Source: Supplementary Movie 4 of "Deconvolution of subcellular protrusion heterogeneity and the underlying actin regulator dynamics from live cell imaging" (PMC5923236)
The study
The authors film the leading edge of migrating epithelial cells, measure edge velocity in small windows (initially 500 by 500 nm) along the boundary, sort the protrusion events by their velocity pattern over time with unsupervised machine learning, and test how drugs acting on actin regulators affect them.

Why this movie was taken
It is the solvent control (DMSO, added half an hour before imaging) for the Cytochalasin D experiments. One PtK1 cell is stained with CellMask Deep Red, a membrane dye (grey). Coloured outlines on the edge are probing windows, coloured by the class the software gave their protrusion: blue, Cluster I; cyan, II-1; yellow, II-2; red, II-3; magenta, III. Short or small protrusions were left out of the analysis, so not every stretch of edge is coloured. Single panel, spinning disk confocal, one frame every 5 s, clock from 0 to 995 s. Scale bar 20 µm.

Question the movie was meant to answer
How does the edge of a control cell move over time, and where and when along it does each protrusion class appear?

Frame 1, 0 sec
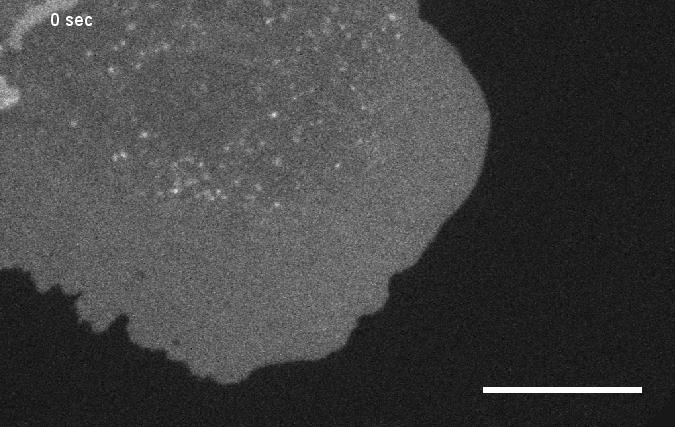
This PtK1 epithelial cell is spread flat, with a broad thin sheet that advances and withdraws at its free edge. In such cells, Arp2/3 nucleates branched actin just behind the membrane, and filament ends elongated by factors such as Ena/VASP push the membrane outward. Membrane tension, retrograde flow and myosin contraction oppose them, so each stretch of edge cycles between protrusion and retraction. The experiment asks whether those protrusions fall into distinct velocity patterns over time. This DMSO-treated cell gives the baseline for Cytochalasin D, which caps barbed ends; actin itself is not labelled, so its activity must be inferred from edge motion.

CellMask marks the membrane. Bright puncta, probably endocytic vesicles carrying internalised dye, cluster in the cell body, while a rim roughly 12–20 µm wide is nearly free of them, as expected of an actin-filled lamella that excludes organelles. The edge is already uneven: one flank is a smooth convex lobe, suggesting coordinated actin pushing, whereas the other flank is scalloped and notched, suggesting small regions extending or retracting independently. A faint, sub-micrometre pit lies just inside that scalloped edge, where the sheet may be thin. A single frame cannot tell which regions are moving, and no window yet carries a cluster assignment.

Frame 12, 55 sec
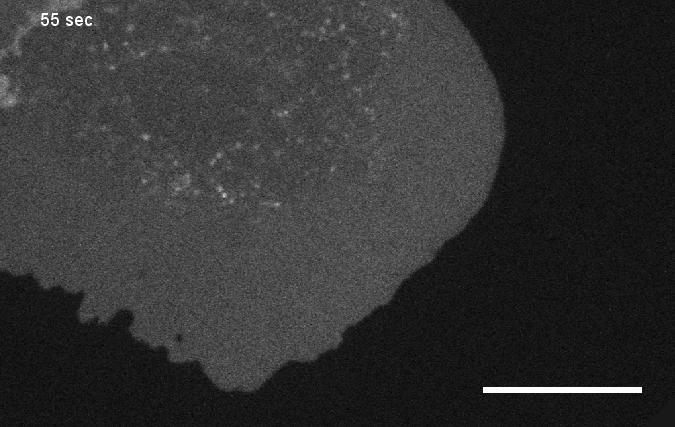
The smooth lobe is protruding as one continuous front, but not at one speed: its apex moves out by about 1.7 µm in 55 s, while the shoulder farther from the scallops gains about 3 µm, so rates run from roughly 2 to 3 µm/min with no pause or clear burst. The contour stays smooth, so neighbouring stretches are probably sharing a continuous polymerising Arp2/3 network, with more net assembly toward that shoulder. The vesicles stay behind, and the lamella between them and the edge widens, so this is extension ahead of the cell body.

The other flank behaves differently. The blunt tip extends about 2 µm and broadens, and the notch next to the lobe fills in, yet a neighbouring bulge draws back by about 1 µm, as do several small knobs along the scalloped side. Pushing and withdrawal therefore coexist within a few micrometres, supporting the earlier guess of local independence. The faint pit just inside the scalloped edge darkens steadily, so the sheet is thinning or opening there. No windows are coloured yet; the lobe may already have been protruding when filming began, leaving its onset unrecorded.

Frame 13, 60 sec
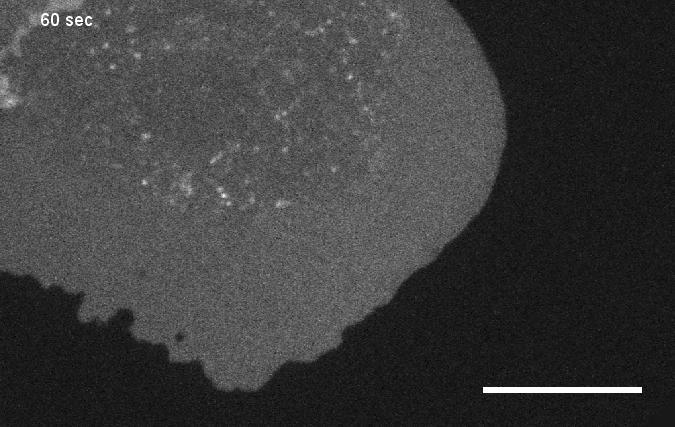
The large lobe is still protruding: its front moves out by about 0.2–0.3 µm in 5 s, close to the limit of what can be measured here but consistent with the earlier rate of about 2 µm/min. The shallow notch where it meets the other flank also appears to fill a little further and becomes smoother. The simplest reading is that actin polymerisation, probably Arp2/3-driven, still outpaces retrograde flow here. The scalloped side and blunt tip show no clear net movement, so this interval does not reveal a new protrusion or retraction cycle there.

Some vesicles change position by about half a micrometre while others hold still, as expected if some are being transported and others are tethered; none clearly enters the lamella. The former faint pit inside the scalloped edge is now a dark gap nearly 1 µm wide, still surrounded by intact sheet. It is therefore not a bay closed off by neighbouring knobs; it may be a small hole opening through the thin lamella, or an unlabelled vacuole. No edge window is classified yet.

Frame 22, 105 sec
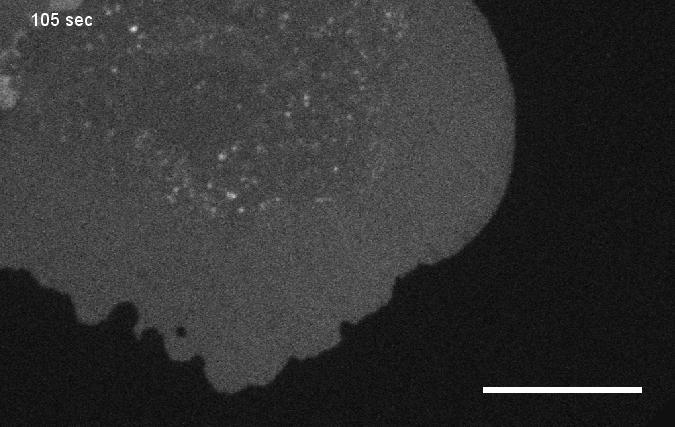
The lobe keeps protruding unevenly. Its apex gains about 1.2 µm in 45 s, roughly 1.6 µm/min without a clear burst, while its shoulders move out by about 2 µm or slightly more, so the front broadens and flattens. Actin assembly probably still outpaces retrograde flow along the whole arc, with more net extension at its sides.

The lobe's boundary with the scalloped flank sharpens. From about 90 s a small step and notch appear there as the lobe advances and the adjacent edge stalls or withdraws slightly, so the earlier filling of this junction did not last. Farther along, the bays deepen by about 1 µm or more and a new one opens beside the dark gap, which itself widens slightly, while some knobs hold or swell. Local loss of adhesion or actomyosin pulling between anchored knobs could explain this, though neither is labelled. The blunt tip draws back by up to about 0.8 µm. The vesicles remain behind the lamella, and no edge window is classified yet.

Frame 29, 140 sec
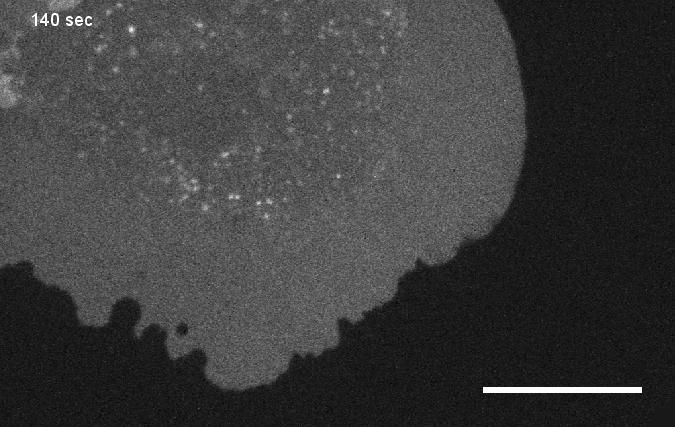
The lobe is still advancing, but its base has begun to break up. The apex gains about 1.3 µm in 35 s, about 2.2 µm/min, a little faster than in the previous interval, and it advances without a pause. The shoulder farther from the scalloped flank gains more, about 2 µm, so net actin assembly at the front is probably sustained or slightly increased.

At the opposite shoulder, the smooth contour flattens by 110 s, and by 115 s a new step cuts in and persists. The edge there mainly stalls, withdrawing by only about half a micrometre, while the lobe beside it keeps moving. The scalloped behaviour has therefore spread a few micrometres into the lobe. Local loss of adhesion, weaker polymerisation or contraction could each start such a stall; the membrane dye cannot separate them.

Along the scalloped flank, bays beside the knobs deepen by up to about 1 µm, narrowing the knob that holds the dark gap. The gap widens to about 1.4 µm and its floor is now almost as dark as the bare substrate, which favours a hole through the sheet over a membrane-bound vacuole. The blunt tip rounds up with little net movement. No edge window is classified yet.

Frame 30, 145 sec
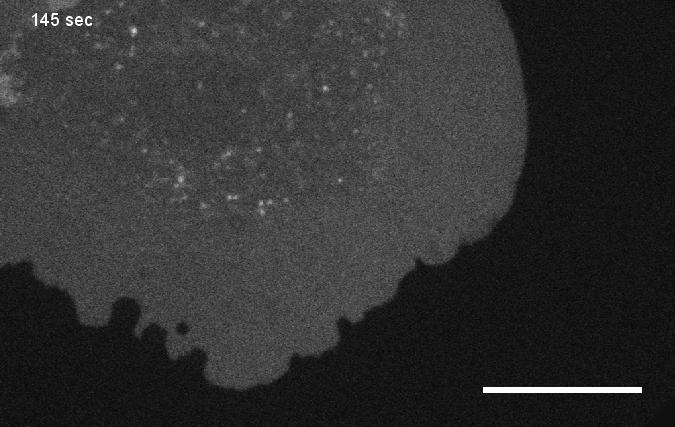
The lobe is still protruding: its front gains about 0.2 µm in 5 s, near the measurement limit but consistent with about 2 µm/min, so actin assembly there probably still outpaces retrograde flow.

The clearest change is at the lobe's shoulder beside the scalloped flank. A step there held a fainter strip of membrane at 140 s; now the strip matches its surroundings and the step is shallower, by roughly half a micrometre. A thin or partly out-of-focus membrane sheet may have filled out or settled onto the substrate as polymerisation resumed. One frame cannot distinguish this from a brief fluctuation, but it suggests that part of this shoulder can recover. The narrow notch beside it remains.

Elsewhere, the bays, blunt tip and dark gap show no clear net movement. Some vesicles shift by about half a micrometre without entering the lamella. The whole image dims, background included, so that is not membrane loss. No edge window is classified yet.

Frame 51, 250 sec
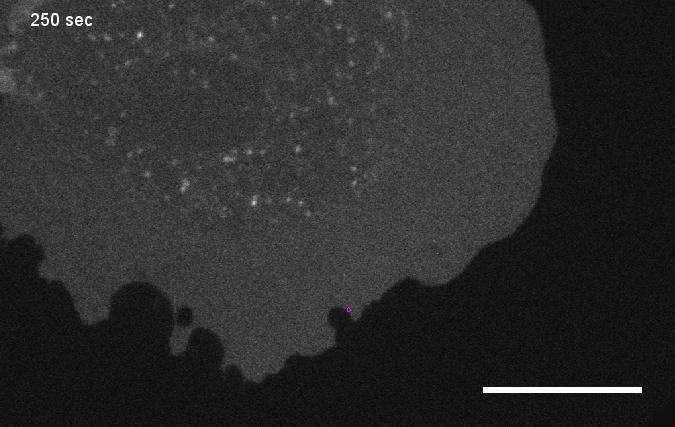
The two flanks are diverging: the lobe keeps protruding while the scalloped side loses ground. The lobe's apex gains about 3.5–4 µm in 105 s, still about 2 µm/min. The shoulder away from the scallops, until now the fastest part, slows sharply after about 190 s and its outer part nearly stops, leaving the apex angular; net assembly is probably fading there first. Near the scallops, the lobe's base fills its notch by about 200 s and advances 3–4 µm, so the break-up noted at 140 s was temporary. Renewed branched-actin assembly spreading sideways is a plausible cause.

On the far scalloped flank, the knob between two bays withdraws between 180 and 200 s, merging them into one roughly 8 µm wide. A thin strand briefly remains, probably a retraction fibre on surviving adhesions. The dark gap beside this bay widens to about 2 µm and shifts inward by about 1.5 µm. The blunt tip narrows, suggesting lost adhesion or contraction.

The first classified window, Cluster III, appears at 240 s on the small tooth beside the lobe's base and by 245 s lies on the wall of the neighbouring bay. This class is named for accelerating protrusion in PtK1 cells (PMC11538677), but acceleration is not yet visible.

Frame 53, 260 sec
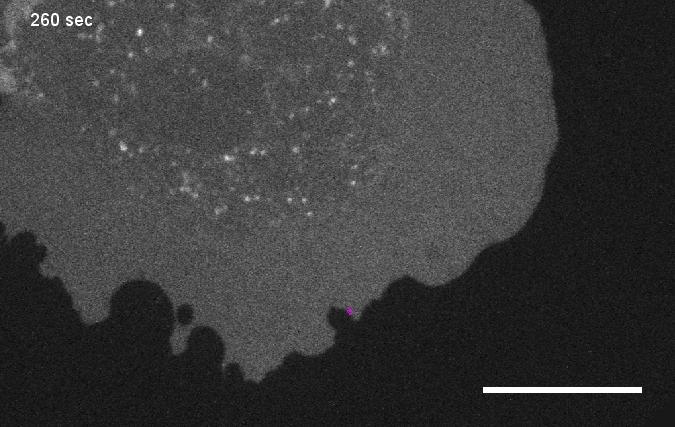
The control cell continues the same split behaviour, with little change in 10 s. The lobe advances by about 0.2–0.5 µm, most clearly from its apex toward the scalloped side, with only a short stretch gaining on the far shoulder. Its polymerising front is therefore still outpacing retrograde flow at about 2 µm/min, but over less of the arc. The stalled stretch at the lobe's base draws back by about half a micrometre. On the far scalloped flank, the larger bays deepen by about half a micrometre or less, near the measurement limit, which fits slow continued withdrawal between knobs that hold their place, probably on surviving adhesions. The blunt tip recedes by a similar small amount.

The single Cluster III mark persists on the wall of the small bay beside the lobe's base, but the edge beneath it moves by no more than about 0.3 µm. Protrusion may be starting there, yet these two 5 s steps cannot show whether it accelerates; the class was assigned from the whole event. The cell and background brighten together, so this is not added membrane.

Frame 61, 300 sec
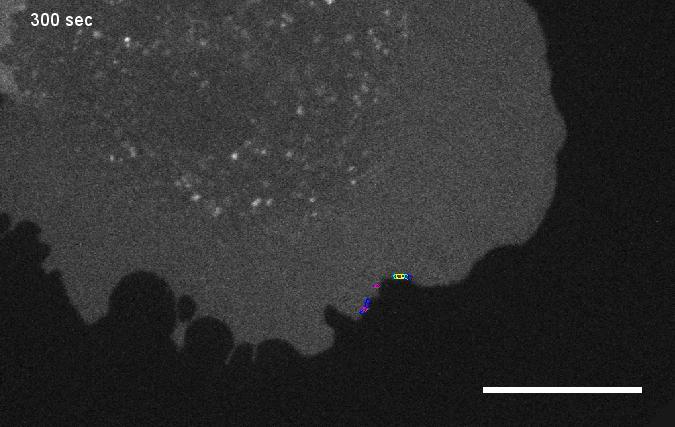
The blunt tip collapses, the fastest net movement so far. It first narrows to a point by about 280 s, then the edge withdraws by 4–5 µm, mostly between 285 and 300 s, leaving two rounded bays and thin strands between them. The strands are probably retraction fibres held by surviving adhesions, while actomyosin contraction or membrane tension rounds the unattached edge between them. The narrowing noted at 250 s was therefore the prelude to detachment. Nearby, the dark gap has reached more than 2 µm across and shifted another 1 µm inward, with only thin walls separating it from the bays on either side.

The lobe still protrudes, its apex gaining about 1 µm, but its contour becomes angular, its far shoulder no longer advances, and the step to its stalled base deepens, so actin assembly is less evenly coordinated.

Protrusion classes now mix within a few micrometres. Cluster I (fluctuating in the authors' description) joins III at 265 s in the small bay. One wall of that bay gains about 0.5 µm while the other withdraws as much. II-2 (285 s), then II-1 (290 s), both periodic types, appear by the lobe's base as it withdraws slightly. Neighbouring patches may run different actin programmes, though windows slide along the edge by 300 s, perhaps through tracking.

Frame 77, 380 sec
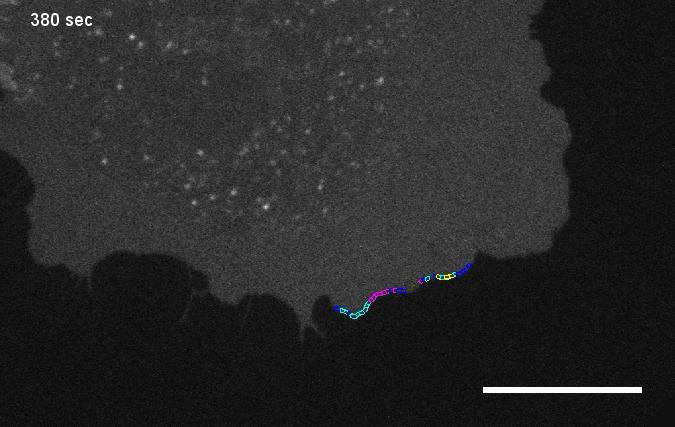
The scalloped flank collapses further while the small patch beside the lobe switches from stalled to protruding. The last broad part of the blunt tip thins between two bays, forks by 365 s and is reduced to strands by 380 s, with its edge back about 6 µm, mostly after 340 s. Farther along, projections withdraw 6 µm or more and their bays merge, leaving thin strands. The dark gap is carried inward with this retreat by about 3 µm, its outer walls thin to strands, and by about 380 s it opens into the neighbouring bay. This fits adhesion loss with contraction or tension pulling the sheet in.

The concave edge between the small tooth and the lobe's base changes by only about 0.2 µm on average until 340 s, then advances by about 1 µm in 40 s; Cluster III windows, multiplied on the tooth since about 335 s, cover part of it. That late speeding up fits the accelerating description, perhaps through stronger actin assembly. However, Clusters II-1, I and II-2 flank it, the class labels slide along the edge, and the unlabelled gaps advance too.

The lobe is losing its coordination: its apex gains only about 0.6 µm, its corner near the base still advances 2–3 µm, and its far shoulder retracts by about 1 µm into new scallops.

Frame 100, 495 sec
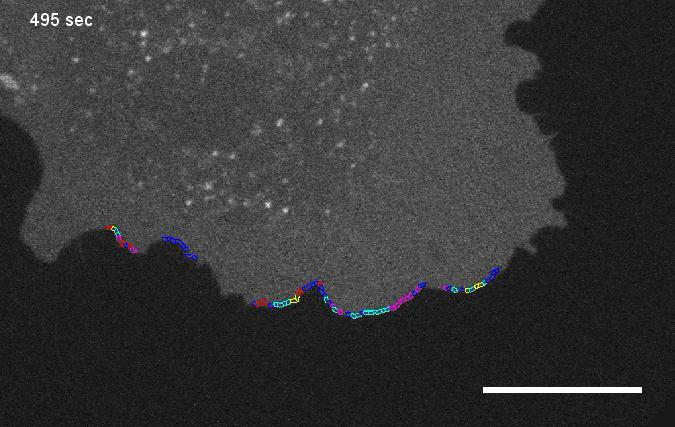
The cell swaps its active edges: the lobe stops protruding and starts to withdraw, while the former stalled base and parts of the scalloped flank push out. The lobe's apex stalls, then draws back slightly. The two bays already begun on its far shoulder deepen by 3–4 µm at a steady 1.6–1.9 µm/min, while the knob between them loses only about 1 µm, and a third notch opens beside them at about 440–450 s. By 495 s the corner near the base has withdrawn about 2 µm, leaving short spikes, probably retraction fibres on surviving adhesions. Net actin assembly there has probably fallen below retrograde flow and contraction.

Beside it, the step at the lobe's base fills by 420 s, and the Cluster III stretch gains 2–3 µm. The neighbouring II-1 bulge broadens with little outward gain, so the classes still describe different local behaviour.

II-3 windows first appear at 395 s in the far bay and at 400 s next to the remaining strands of the blunt tip, followed there by II-1 and II-2. The strands disappear by about 455 s and the edge beside them recovers about 1.5 µm, so collapse there was not terminal. The bay into which the dark gap opened smooths out by about 430 s. Farther along, bays still deepen by about 4 µm, although scattered classified windows now mark protrusion events beginning between them.

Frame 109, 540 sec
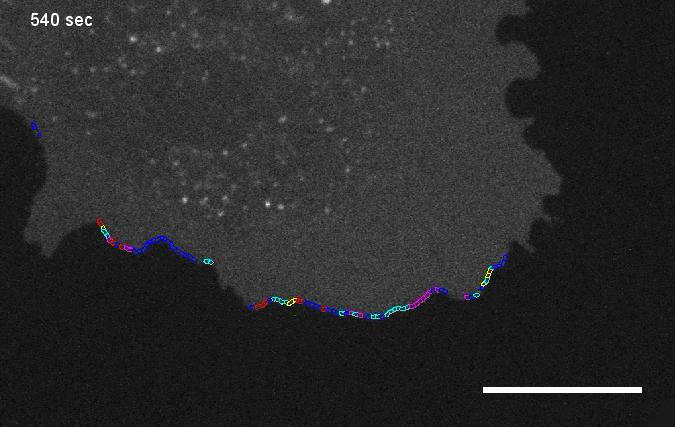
The cell closes the deep notch between the II-1 bulge and the patch carrying II-3, II-1 and II-2 windows. The edge there advances by nearly 3 µm in 45 s, with about 1 µm gained by 510 s and 2 µm by 520 s, then slower filling. The bulge's front barely moves, so the membrane fills in mainly from its steep side; actin assembly has probably spread sideways, though membrane tension could also help flatten the notch. Most windows there are Cluster I: fast early filling need not conflict with fluctuation over the whole event. In later work on PtK1 cells the fluctuating class was split into steady and bursting protrusions (PMC11538677).

The Cluster III stretch and the bay beyond it still gain 1–1.5 µm, whereas the lobe continues to lose ground: the tip of its apex draws back by roughly 0.5 µm, the edge just above it by more than 1 µm, and its far-shoulder bays deepen by 1–1.5 µm. The shift in active edge noted at 495 s therefore persists.

Along the scalloped flank, Cluster I windows extend along an edge that gains up to about 1 µm. New Cluster I windows also appear in the far bay, probably marking a protrusion onset after its retraction.

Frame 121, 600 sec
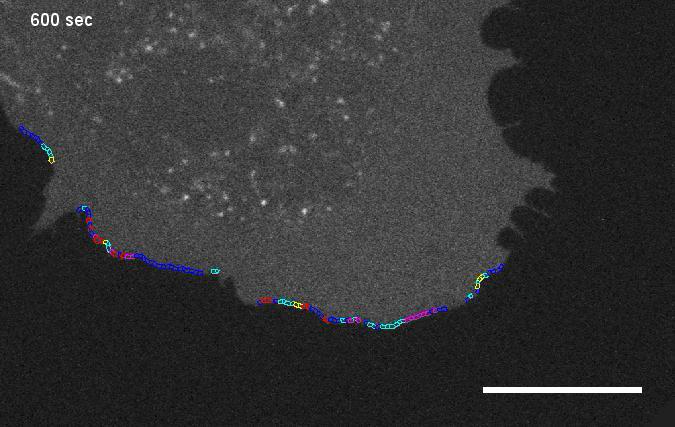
The cell completes its swap of active edges: several formerly retracted bays fill into smooth fronts while the lobe retreats. The Cluster III stretch and its Cluster I neighbour gain about 1.5–2.5 µm and are now almost level with the neighbouring II-1 bulge. Most of this advance is close to steady, at roughly 1.5–3 µm/min; only the edge nearest the lobe, outside the III windows, speeds up clearly after 580 s, so this minute shows no acceleration specific to the class. The Cluster I concavity on the scalloped flank fills by roughly 3 µm. Its deepest part starts moving at about 550 s, one side was already advancing, and the other side starts only after 580 s. Staggered onsets along one contour are what local actin assembly spreading or switching on piecemeal would produce.

The far bay advances by up to about 1.5–2 µm, confirming the onset suspected at 540 s, and gains II-1 and II-2 windows. The projection beside it withdraws and thins to a tapered spike, probably still held by adhesion.

The lobe's far-shoulder bays withdraw by 2–2.5 µm, the knobs and edge between them and the apex by up to 4 µm, and the apex itself by nearly 1 µm. Rounded bays separated by thin strands spread down its corner, consistent with contraction or tension between surviving adhesions.

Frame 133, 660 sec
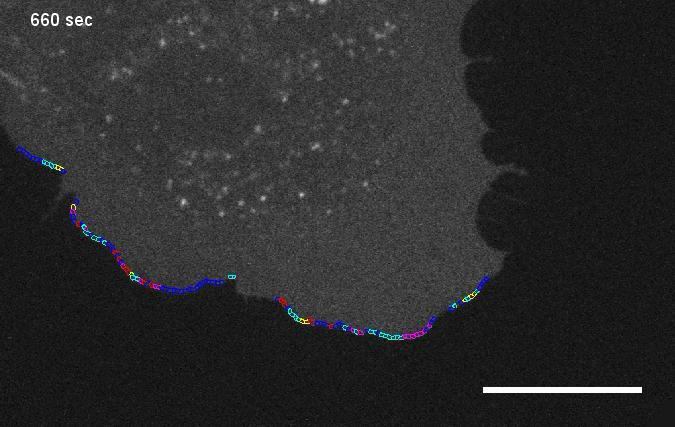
The cell's swap of active edges intensifies. The lobe, the leader at first, now retreats faster: its far-shoulder bays withdraw by about 2.5–4 µm, and the knob between the two upper bays collapses by about 6 µm to a thin strand, mostly after 630 s. The apex narrows but holds out until about 645 s, then its sheet pulls back some 4 µm by 660 s, leaving a thin spike, while the small bays down its corner merge into one. This fits anchored points giving way in turn under contraction or membrane tension: each knob resists until its adhesions fail.

The Cluster III stretch advances unevenly. Part of it gains about 2.4 µm at a nearly steady rate, while the side nearer the lobe pauses from about 610 to 640 s and then gains about 1.3 µm in 20 s. Its neighbour nearer the lobe hardly moves, so a step forms. Locally strengthened actin assembly could explain the late surge, but only part of the stretch accelerates.

On the scalloped flank, the Cluster I front advances about 3 µm and becomes a bulge, but a poorly classified stretch beside it makes no net progress and becomes a shallow dip. The far bay also gains about 2 µm, while the adjoining projection withdraws to a faint strand, probably a retraction fibre.

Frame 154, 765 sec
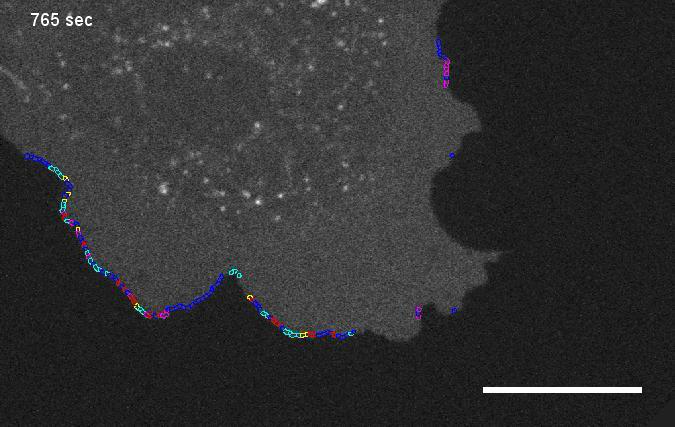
The cell's scalloped flank now protrudes as the main front, while the former lobe continues to collapse. The Cluster I bulge advances by about 3–4 µm, and the edge joining it to the far bay gains about 2–3 µm as one smooth contour. All five classes still lie side by side along it, so separate velocity histories can contribute to a shared advance. Between the two bulges, the dip sharpens into a notch, mostly because its sides advance while its floor stays behind and withdraws only about 1 µm; net actin assembly there probably falls just short of flow or contraction.

The lobe's apex loses its spike by about 680–700 s. The bays merge into one roughly 15 µm wide and withdraw by up to about 7–8 µm, most quickly before 690 s. Above it, a Cluster III window appears at 715 s and Cluster I at 725 s, where retraction has just stopped, and the edge regains about 0.5 µm, suggesting a new cycle. The outer part of the shoulder is still withdrawing.

The older Cluster III front stalls, loses most of its windows by 750 s and becomes ragged, with a 2 µm notch beside it: its advance was not sustained.

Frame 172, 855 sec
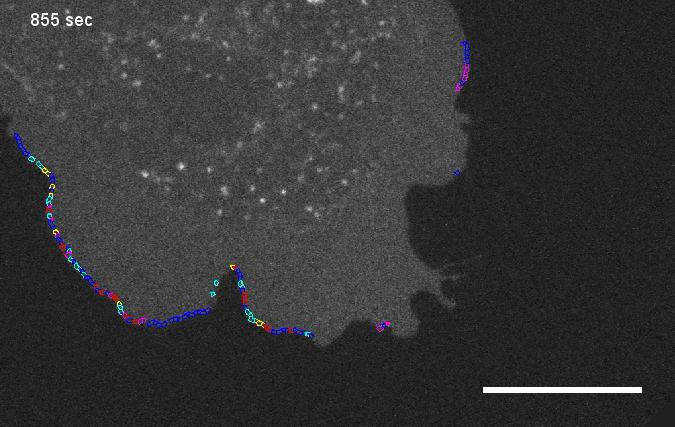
The cell restarts protrusion on the former lobe's far shoulder. The edge carrying Cluster III and I windows there gains about 3 µm, confirming the new cycle suspected at 765 s. It speeds up from a near standstill before 760 s to about 2–3 µm/min after 800 s, then holds that rate, suggesting that actin assembly again outpaces retrograde flow. The start also spreads: the edge moves first between the two groups of windows and 30–50 s later on either side. So acceleration is visible, but it is shared by both classes. Just below, sheet fills the upper part of the large bay by 2–3 µm, while the knob between them shrinks to a spike.

The rest of the lobe still collapses: the bay's inner edge withdraws another 3–4 µm and the corner below it up to about 7 µm, breaking into a deep bay and thin strands, probably retraction fibres.

The scalloped flank advances about 2 µm, with its outer side slowing after about 810 s. The notch narrows from about 7 to 4 µm as both walls, mostly Cluster I on one side and mixed on the other, push inward, but its tip does not fill. Strong adhesion loss or contraction at the tip could keep it open. The older Cluster III front, now largely unclassified, remains ragged.

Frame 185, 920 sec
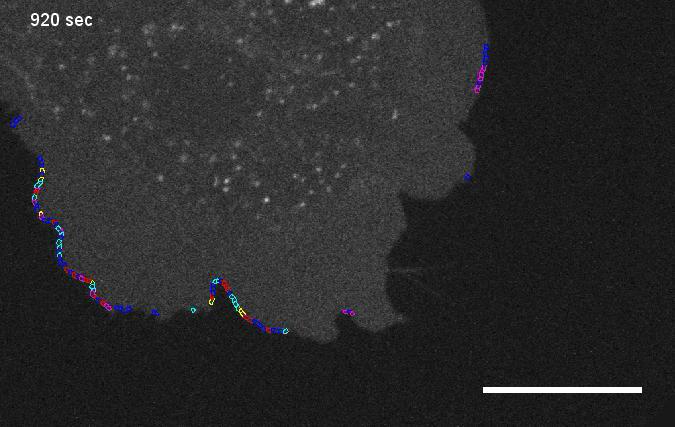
The cell redistributes its active edges again: the scalloped flank's main front stalls while the former lobe's shoulder keeps growing. The Cluster I front loses most of its windows by 875–890 s, then draws back about 1.5 µm and turns ragged, so net actin assembly there has probably fallen below flow and contraction. Its outer side still advances 1–2 µm unevenly, forming a step among mixed classes.

The adjacent notch now fills at its tip by about 1.5 µm, mostly after 890 s, and narrows to under 3 µm. Its tip was therefore stalled rather than permanently pinned; renewed assembly or membrane tension could close it.

The far shoulder with Cluster III and I windows gains about 2–3 µm at a now steady 2–3 µm/min, so the speeding up seen before 855 s has reached a plateau. The neighbouring sheet rounds into a lobe as the intervening spike disappears. Below, the corner's projection collapses by 875–890 s, its edge withdrawing about 7 µm and leaving faint strands, probably retraction fibres on surviving adhesions.

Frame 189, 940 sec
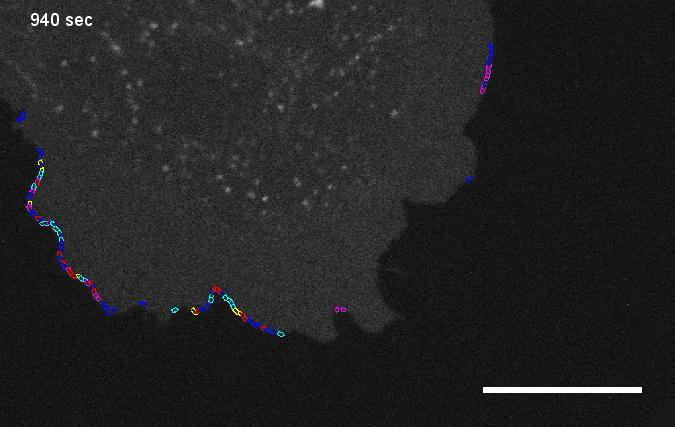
The cell keeps redistributing its active edges, with protrusion and withdrawal both continuing close together. The far shoulder with Cluster III and I windows gains about 0.7 µm in 20 s, still near 2 µm/min without evident acceleration, so actin assembly there probably keeps outpacing retrograde flow. The neighbouring lobe grows less, but the cleft between them fills by under 1 µm, and the two are becoming one front.

On the scalloped flank, the notch tip fills by a further 1 µm with II-3 windows at its apex and grows shallower, supporting the view that it was stalled, not pinned. Beside it, the former Cluster I front withdraws about 1 µm, leaving a small spike between shallow bays. The outer side advances by up to about 0.8 µm among mixed classes, and one small step there smooths by 930 s.

At the collapsed corner, the bay's edge retreats steadily by 1–1.5 µm while its strands shorten and fade, as expected of retraction fibres losing their last adhesions.

